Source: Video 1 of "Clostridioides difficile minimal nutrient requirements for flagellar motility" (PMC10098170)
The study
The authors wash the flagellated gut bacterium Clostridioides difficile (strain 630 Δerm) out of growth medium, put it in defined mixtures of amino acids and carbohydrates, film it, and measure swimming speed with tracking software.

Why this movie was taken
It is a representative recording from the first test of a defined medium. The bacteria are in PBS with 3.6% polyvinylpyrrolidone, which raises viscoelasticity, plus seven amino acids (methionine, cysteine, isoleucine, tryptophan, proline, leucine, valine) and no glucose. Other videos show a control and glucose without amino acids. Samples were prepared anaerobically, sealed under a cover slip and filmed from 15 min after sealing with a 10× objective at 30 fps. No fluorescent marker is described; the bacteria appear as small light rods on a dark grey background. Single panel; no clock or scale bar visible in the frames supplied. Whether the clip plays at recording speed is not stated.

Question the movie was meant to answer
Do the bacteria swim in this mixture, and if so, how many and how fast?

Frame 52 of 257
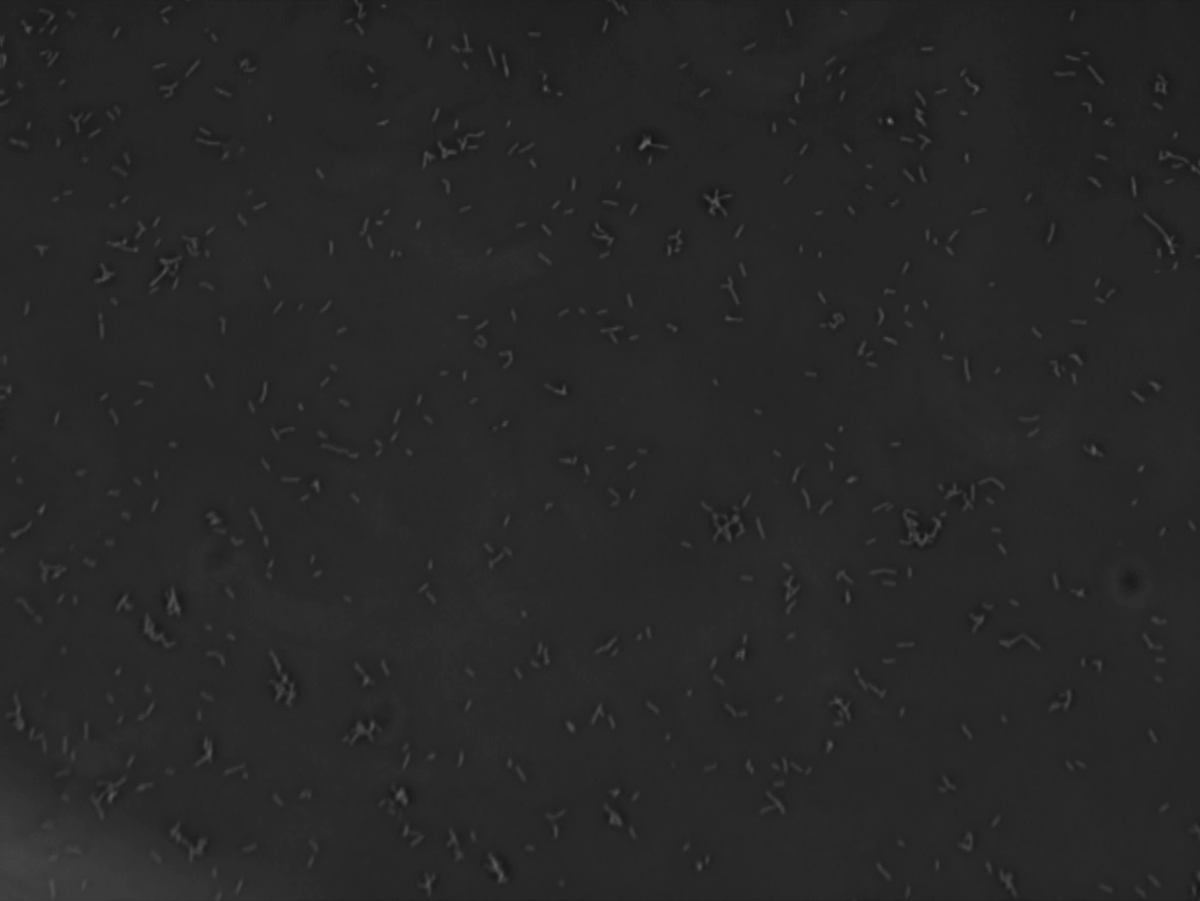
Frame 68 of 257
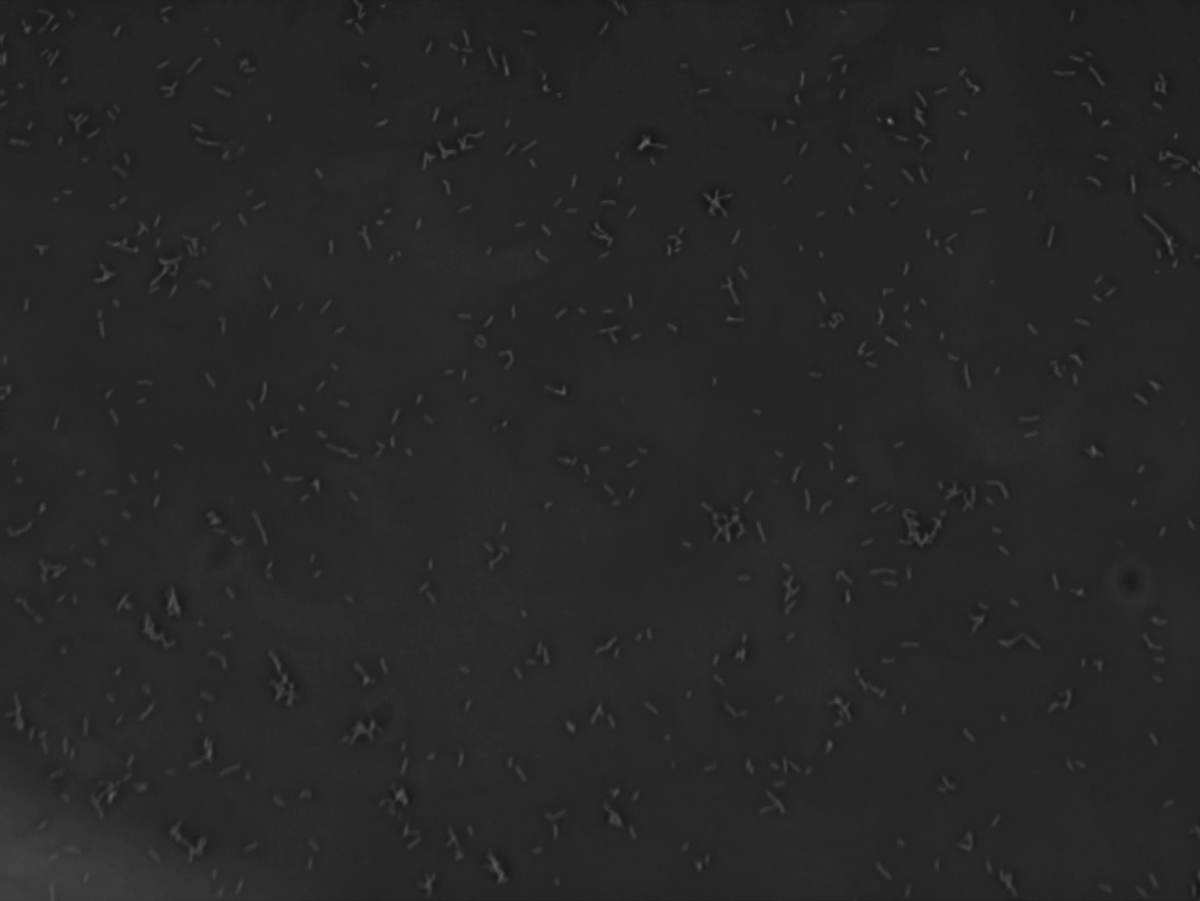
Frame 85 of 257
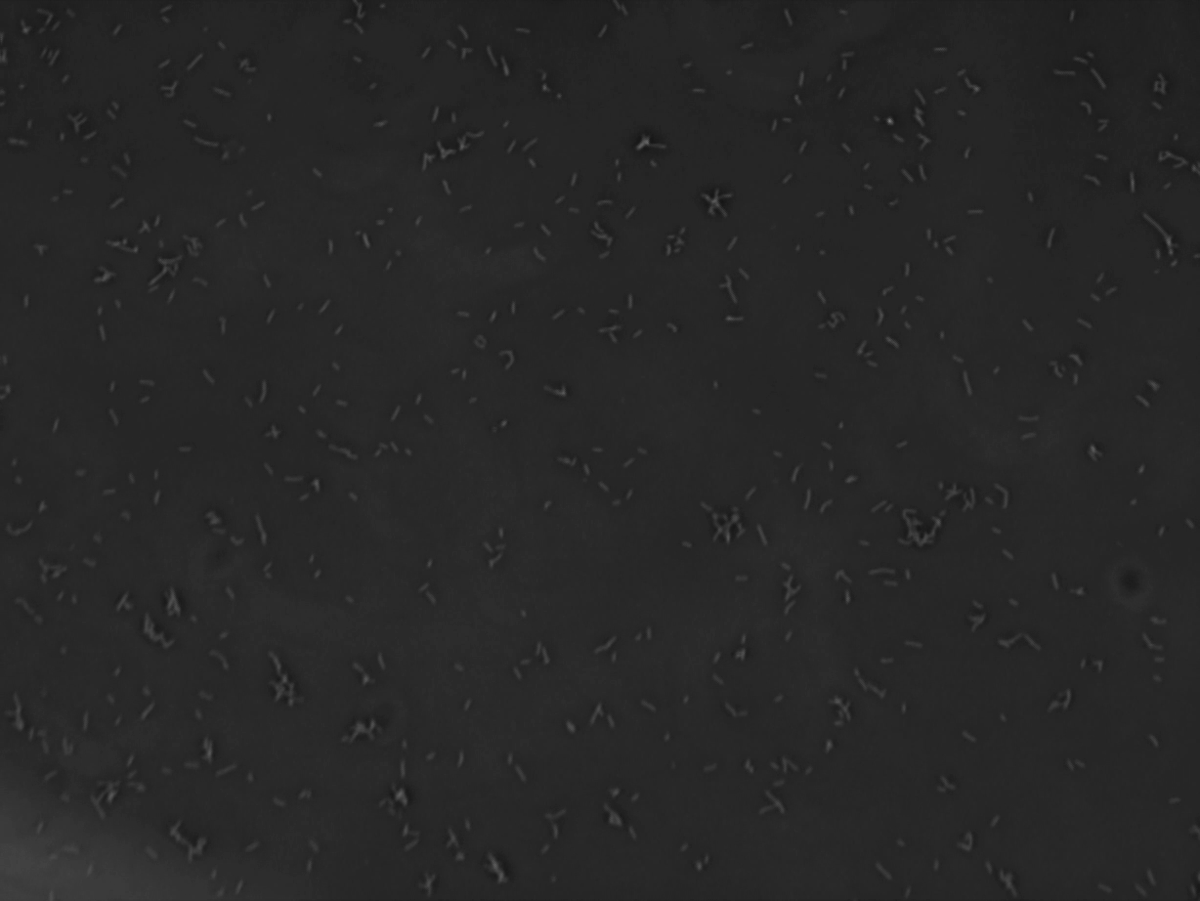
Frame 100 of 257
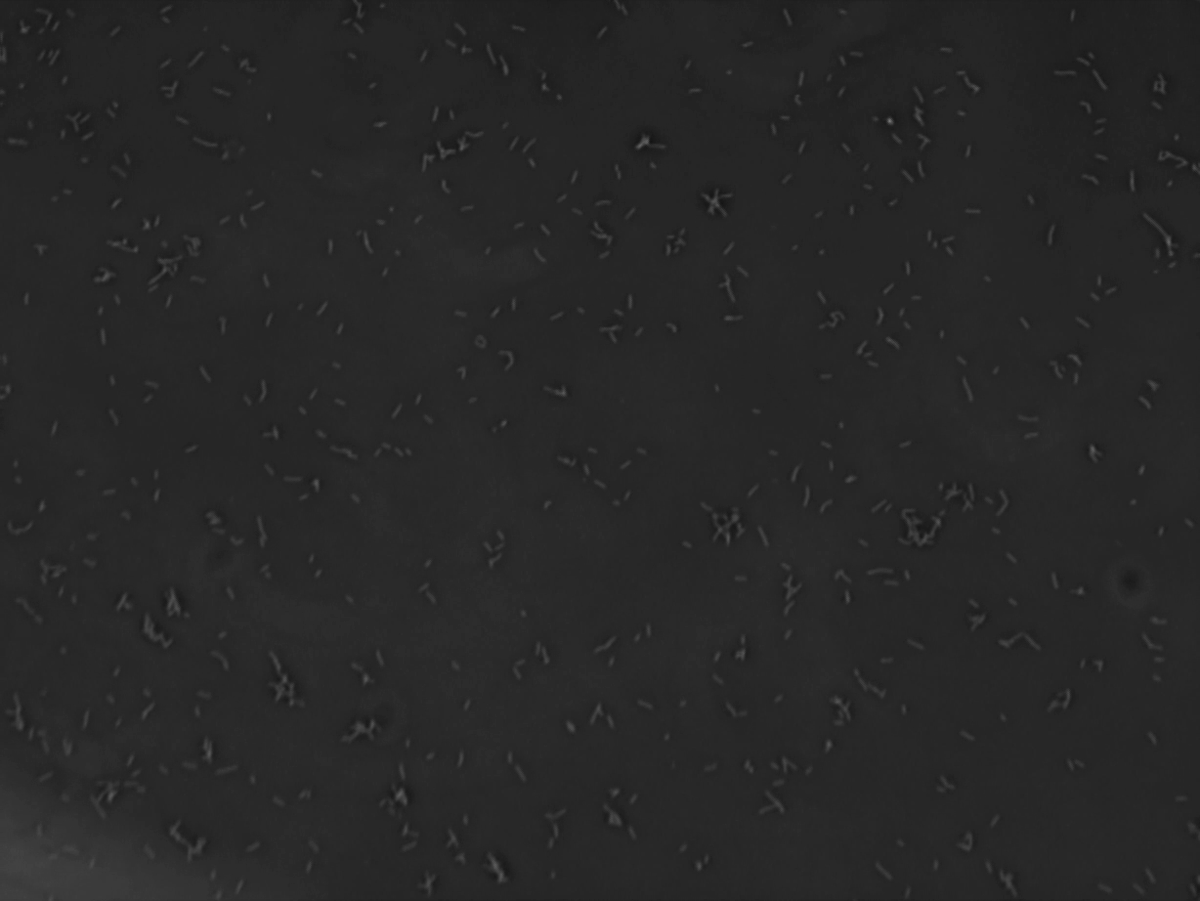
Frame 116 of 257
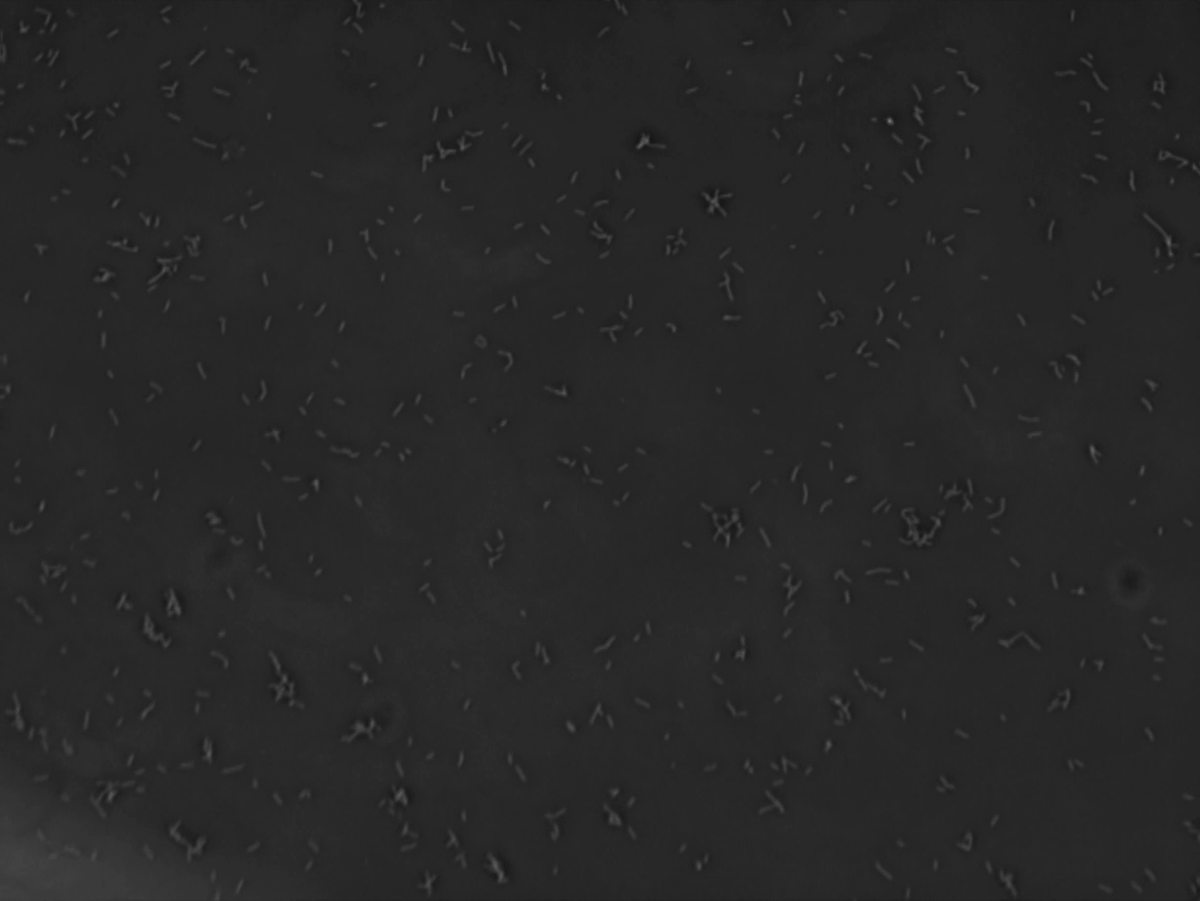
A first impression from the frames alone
A rigidly bent chain swims repeated clockwise laps around a nearly fixed centre and passes through the cluster without being caught. Seen: the chain leaves the branches around frame 52, turns clockwise with its bend unchanged, re-enters at about 145, crosses the branches and leaves again by 231. It regains nearly the same place and posture after about 180 frames, on a circle about one chain length across. Inference: unseparated daughters keep a coordinated thrust, and the bend angle sets the path. The orbit centre hardly wanders over more than one lap, which is notable for a free swimmer and leaves open a long flagellar tether or hydrodynamic holding by the cluster. If the chain is free, incomplete separation would turn a swimmer into one that gains almost no net distance, so displacement-based motility scores would miss it.

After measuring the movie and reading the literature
Bent bacterial chains swim in repeated circles
One stiff, bent body of this gut bacterium, probably two undivided cells, swims just over one lap of a small circle, and in the control movie 20 of 21 tracks of strongly bent bodies turn towards their bend, so body shape may steer the swimmer.

What could not be tested comes first: flagella, septa and height above the glass are invisible here, and no one altered body shape. Cause is therefore inferred.

The first reader saw a bent chain circling beside a branched cluster, and it is there (one body). A kymograph around the orbit shows one unbroken band that leaves the cluster, goes round, passes through the branches and leaves again. A rigid template follows it from frame 62 to 256, through 386 degrees of orbit and 374 degrees of body rotation, just over one lap. The bend is 123 degrees before the crossing and 121 after, and speed is 0.53 and 0.54 pixels per frame in the open and in the cluster. It is neither caught nor slowed. The centre is not truly fixed: it shifts about 2.4 pixels as the radius shrinks from 16.3 to 14.3.

The body lies almost along the path, like a curved train on a curved track. No point of it stays still, which argues against tethered spinning. A small cell sits near the centre but does not rotate with the chain. In the control movie, two bent bodies make near-complete circles with no cluster, so a cluster is not needed. Other cells appear inside those circles and were not tracked.

In that movie, across 49 tracks of long bodies, signed body curvature predicts signed path curvature (Spearman 0.79), and 20 of 21 strongly bent tracks turn towards their bend. Some tracks may repeat a body. Evidence against shape as the whole story: the relation is weak in short cells (0.18) and not significant in the main movie, and a straight-looking cell also circles. Left and right turns are balanced, 167 against 165, unlike the single handedness of one wall, but two walls or backward runs could also give that.

That the orbiter is two undivided cells, lies near a surface and does not roll are inferences; its bend keeps its side at 30 frames per second.

The source paper reports median speeds only, so orbiters do not affect its result. The same group's earlier paper noted runs of 'varying curvature' and used displacement per body length, where an orbiter would score low. Circling from asymmetric shape is established for artificial L-shaped swimmers. I found no report tying C. difficile turning to body bend, within a limited open-access search. This is a new case of a known physical effect. Imaging septa and flagella, and bend against radius in many individually identified chains, would settle it.

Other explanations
- Near-wall circling from flagellar rotation, independent of shape: about 13% as the main cause. For: straight-looking cells can circle. Against: one wall should give one handedness, but Video 2 has 167 clockwise and 165 counter-clockwise tracks turning over 90 deg, and long bodies turn to their bend side. Two walls or backward runs could mix handedness, and strongly bent tracks are 6 clockwise, 15 counter-clockwise, so a contribution is not excluded.
- Flagellar tether to the cluster or to a cell in the ring: about 8%. For: a small cell sits within about 5 px of the orbit centre throughout. Against: that cell moves about 7 px and reorients only tens of degrees while the chain rotates 374 deg; the orbit drifts and tightens; Video 2 has circlers with no cluster. Cells also appear inside those circles and were not tracked, so a central partner is not excluded there.
- Holding by the cluster: about 3%. Speed and turning do not change there; circles occur without clusters.
- Two cells passing in turn, or a tracking error: below 2%.
- Drift or flow: below 1%; neighbours stay nearly still.

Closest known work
Nearest in organism: PMC8333305 (passages read), same group, strain and polymer. Same: long runs of 'varying curvature', with backward-run curvature able to differ from forward. It uses displacement/body length and arc-chord ratio, on which an orbiter would score low. Differs: the passages read do not link curvature to body shape or describe circling chains.
Nearest in mechanism: PMC8479359 (passages read), artificial L-shaped swimmers circle because of their shape. Differs: synthetic, simulated particles.
PMC13554207 (passages read): curved versus straight Vibrio cholerae in gels; the passages read do not describe planar orbits set by bend.
Not opened, abstracts only: PMC4438609 and PMC13078776 (near-wall circles of E. coli from wall and flagellar rotation); PMC12694794 (C. difficile CmrR/CmrT promote chaining and impair swimming).
Left as new: the measured link between bend side and turning side in long C. difficile bodies, and the orbiting bent chain.

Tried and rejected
- Image correlation for the lap return peaked at only 0.41 because background cells dominate the crop; replaced by the rigid template.
- A first tracking run returned no output; rerun faster.
- Segmentation merges chain and cluster at frames 22-46, 142-150 and 208-228, so bend values come only from separated frames.
- A circle fitted to both free arcs pooled has rms 1.8 px, showing that the centre is not strictly fixed.
- The bend-path relation was not significant in the main movie, which has few swimmers.
- Not run: removal of duplicate or swapped tracks in Video 2, tracking of cells inside the Video 2 circles, and forward/backward run separation.
- Pixel size and playback rate are not given, so no micrometre values are stated.

